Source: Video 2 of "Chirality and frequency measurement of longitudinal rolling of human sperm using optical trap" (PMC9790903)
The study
The authors hold single live human sperm, from patients seeking IVF treatment, in an optical trap (1064 nm laser) and film them in standard fertilization medium at about 25 °C. They study head motion and the sperm's orientation along the optical axis.

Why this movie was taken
It is one of two example videos for the method of reading the movement of a vertically trapped sperm. It is a single-panel, unstained, transmitted-light greyscale view, seen from below through the objective. The head is near the focal plane; most of the tail is out of focus. In the authors' bead calibration, an object slightly farther from the objective has a brighter centre and a closer one a darker centre. The crop is 90 × 90 pixels; pixel size is not given. Recording was at 90 or 200 frames per second depending on the patient; which applies here is not stated, nor are the patient and tail orientation. Many file frames are repeats. No clock or scale bar is mentioned.

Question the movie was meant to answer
How, if at all, does the projection of the trapped sperm head change orientation over time, in which direction and how regularly, and what does the brightness pattern suggest about where the tail lies?

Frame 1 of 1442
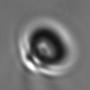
A single live human sperm is held by its head in an infrared trap, so the flagellum can no longer carry it forward and any beating must instead rock, tilt or roll the trapped cell. The head packs condensed DNA under an acrosomal cap and is flattened like a paddle. The neck joins it to a mitochondria-rich midpiece and a tail whose axonemal dyneins slide microtubules, using ATP, to produce bending waves. In free-swimming human sperm, a partly three-dimensional beat commonly makes the head roll. The experiment asks whether that drive survives here as a change in head orientation, and how steadily.

At this moment the head presents an oval profile, a dark band around a paler centre. This fits a flattened head stood roughly upright and seen nearly end-on, so the long axis of the oval can serve as a pointer for rotation. The contrast is lopsided: bright, closely spaced streaks lie along one broad flank, and faint shading extends beyond it. The neck or proximal tail probably lies on that side, perhaps farther from the objective if the bead calibration carries over, but head tilt or an uneven surface could look similar. One frame cannot show whether the flagellum is beating.

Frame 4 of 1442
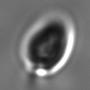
The trapped head has turned and probably tilted as well. The oval's long axis has swung to a clearly different diagonal, and the outline is longer and narrower toward one end. Because the oval looks much the same after a half turn, the swing could be roughly 70° one way or 110° the other, so these images cannot give its direction.

A rigid spin in the image plane would carry every feature around together. Instead, the faint shading beyond the head stays on nearly the same side, now next to a compact bright spot at a narrow end, while the strong bright rim lies along one flank. That fits a head that rolls and leans as its neck end moves less. The paler centre has darkened, perhaps because the head shifted toward the objective, though tilt would also do this.

So large a change across a few file frames suggests active flagellar torque rather than thermal jitter, but trap realignment could contribute. My earlier placement of the neck on a broad flank now looks insecure.

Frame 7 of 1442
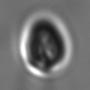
The trapped head keeps changing posture, and its long axis now points almost straight toward the side that carries the bright spot. The axis has turned by about 30° if it took the shorter path, while the brightest rim has moved to the other flank. A flat turn in the image plane would carry that bright flank with it. The swap instead suggests that the paddle-shaped head tipped or rolled, so its other side now refracts more light.

The tapered, notched end stays on much the same side, although its compact bright spot has become a short arc. That modestly favours this end as the neck, with the tail base probably continuing out of focus nearby, but no tail can be traced and the faint shading there has weakened. The centre is slightly paler, too little to separate a height change from tilt.

With about one distinct image in three file frames, these may be neighbouring camera exposures, only about 5-11 ms apart. Such quick reorientation fits a beating flagellum. Three postures cannot yet separate continuous rolling from back-and-forth rocking.

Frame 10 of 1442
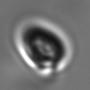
The trapped head keeps turning the way it did in the last step. On the shorter path its long axis has swung another 30-40°, counterclockwise as displayed. This time the bright flank and pale inner streak travel round with it, as they would in a largely rigid turn. Earlier I set an image-plane turn against rolling, but in an upright sperm, roll about its own length appears as exactly that turn. Two steps in one sense favour continuing roll, though one half of a wide rocking swing would look the same.

The notch beside the bright spots has moved less than the axis and no longer sits at the oval's narrow end, which weakens my reading of that end as the neck. A patch of darker shading now lies just outside it. Probably the proximal tail leans out on this side, while its beat supplies the torque. The dark shading could mean it lies nearer the objective, but tilt or refraction from the head could mimic this.

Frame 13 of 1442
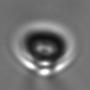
The head makes a third turn in the same sense, its long axis swinging roughly another 30-35° counterclockwise on the shorter path. Since frame 4 it has probably covered more than a quarter turn, so continuing roll, driven by the flagellum, now looks likelier than slight rocking, though a wide rock remains possible. If neighbouring exposures are 5-11 ms apart, this pace would be about 10-20 turns per second.

The paired bright spots have stayed almost still as the oval turned, and now sit midway along a broad flank with matching bright rims on either side. I was therefore wrong to treat the notch as a fixed landmark on the head. More likely, the cell rolls about an axis leaning steadily toward that side. A faint pale streak with darker borders now extends outward there, perhaps the defocused proximal tail, although light refracted by the tilted head could produce it too. The centre is a little paler, as if slightly farther from the objective, or simply tilted differently.

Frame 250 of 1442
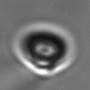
The trapped sperm is still rolling in the same sense, about ten full rolls after frame 13, so its flagellum probably keeps supplying steady torque. The oval again turns counterclockwise through successive diagonals, about 135-150° in the last 12 file frames, with no reversal. This argues against rocking, although sparse sampling could still alias the direction. Because the flattened head looks similar after half a turn, one image cycle probably represents only half a roll.

The head lengthens and its centre darkens when its broad axis points toward the bright-rimmed side, then becomes rounder and paler as it turns across. A paddle rolling about a steadily leaning axis would do this, so the darkening I tentatively attributed to a height shift in frame 4 is better explained by roll phase. Faint shading outside that rim persists but now slants differently, perhaps a defocused proximal tail at another point in its beat; its height remains unresolved.

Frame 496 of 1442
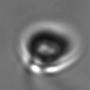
The trapped sperm keeps rolling steadily in the same sense, so its flagellum has probably supplied similar torque across many cycles, with the mean pace only about a tenth lower than up to frame 250. The oval again turns counterclockwise through about half a turn in 11-12 file frames, with no reversal. When it reaches the posture seen at frame 250, nine full rolls earlier, the outline, inner pale ring and paired bright spots nearly repeat, so the trap is holding much the same height and average lean.

Half a roll later, however, the head looks different: the spots are displaced and one end is more pointed. A whole number of rolls restores the posture and an extra half roll does not. Probably its two faces or its neck attachment are not symmetrical, although a lean that wobbles once per roll could look the same. The bright spots also vanish for part of the turn, so they depend on roll phase.

Outside the head, faint streaks shift angle but stay mostly on one side, consistent with a defocused proximal tail sweeping there. Whether it lies nearer or farther from the objective remains unresolved.

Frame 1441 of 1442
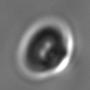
The trapped sperm is still rolling in the same sense, about 35 rolls after frame 496, so its flagellum probably still has the ATP and dynein activity to drive rotation. The drive is no longer even. Between frames 1123 and 1135 the roll almost stopped: over about 15 file frames the axis advanced little more than 20°, where some 200° would be usual. The head stood rounder and darker-centred, and the bright spots and outer streak vanished. Probably the cell stood straighter or shifted toward the objective while the tail briefly failed to turn it. It then resumed rolling in the same sense.

From about frame 1290 the roll slows, from 40-48° to roughly 25-30° per image. The last 12 file frames cover about 110°, with two small steps through postures usually crossed three to four times faster, so this is real slowing and not only variation within a roll. Weaker drive or greater drag could cause it.

The bright spot and its dark-bordered pale streak shift one way, partly return, then move further round, while the oval keeps turning. The neck and proximal tail are probably sweeping side to side as the head rolls. The pale streak suggests a tail farther from the objective, though refraction could mimic it. At the end the streak disappears and the head looks large and dark, as it usually does at this roll phase. Its centre, however, is paler than usual for this phase, so lean or height probably also varies.

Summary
An infrared trap holds the sperm's head while its flagellum, driven by ATP-powered dynein, probably supplies the torque that rolls the cell. In another trap, an inactive sperm turned hardly at all (PMC10400645), which supports an active drive. The paddle-shaped head stands roughly upright, so roll about its own length appears as rotation of an oval. The oval turned counterclockwise as displayed by about 35° per image from frames 4 to 13, and by about 41° per image on average over the whole recording, or nearly 55 full rolls. The pace fell slowly from about 46° per image before frame 250 to about 40° after frame 496. Rolling almost stopped from frame 1123 to 1135, resumed in the same sense, then slowed to about 25-30° per image near the end.

The 481 distinct images span about 2.4 s at 200 frames per second or 5.3 s at 90. The mean pace would then be about 23 or 10 full rolls per second, provided repeats are evenly spaced. Outline, centre and rim change with roll phase, as expected of a leaning, slightly asymmetric head.

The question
Largely answered. The projection rotates continuously counterclockwise, with no sustained reversal. The step from frame 1 to 4, ambiguous alone, best fits about 110° in the same sense. Each half turn takes about 12-13 file frames, mostly 9-17, so rotation is fairly regular but not uniform; the axis lingers when it points along the lean and moves faster across it. Aliasing is unlikely, because the sense stays counterclockwise even in slow stretches with steps of only 10-30°.

The bright rim and paired spots mark the side toward which the neck leans. Outside them lies a pale streak with dark borders, clearest at frames 31, 1108 and 1429. By the bead calibration this puts the tail farther from the objective, with the head nearer. In the companion example movie the contrast is reversed, with a dark tail patch, and the head turns clockwise. Free human sperm turn counterclockwise seen from head to tail (PMC10729817), which fits both movies if the displays are not mirrored. Refraction by the tilted head could still mimic the streak. In another of the study's movies a nearly motionless trapped head also shows a bright rim and one-sided shading, so these alone do not prove beating.

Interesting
First, the roll stalls from about frame 1123 to 1135, for about 25-55 ms, while the bright spots and streak vanish and the centre darkens. The flagellum may have briefly lost torque, or the cell may have straightened or moved toward the objective. I am confident of the stall, but not its cause. Faster imaging of head and tail together, at several laser powers, would separate these.

Second, the bright notch stays mostly on one side while the oval turns past it, swinging to either side but keeping the same average position throughout. The cell probably rolls about an axis with a steady lean and a sweeping neck; frame 1441 is one such excursion. Confidence is moderate, since trap or illumination asymmetry could help hold the pattern in place. Rotating the illumination or refocusing onto the neck would test this.

Third, postures a whole roll apart resemble each other more than postures half a roll apart, throughout the recording. The head faces or neck attachment are therefore probably asymmetric, although a lean locked to each roll could do the same. Confidence is moderate to high for the pattern and moderate for its cause. The late slowing, over roughly the last 50 images, may reflect a weaker beat, greater drag or laser damage; longer recordings and trapped immotile sperm would distinguish these.

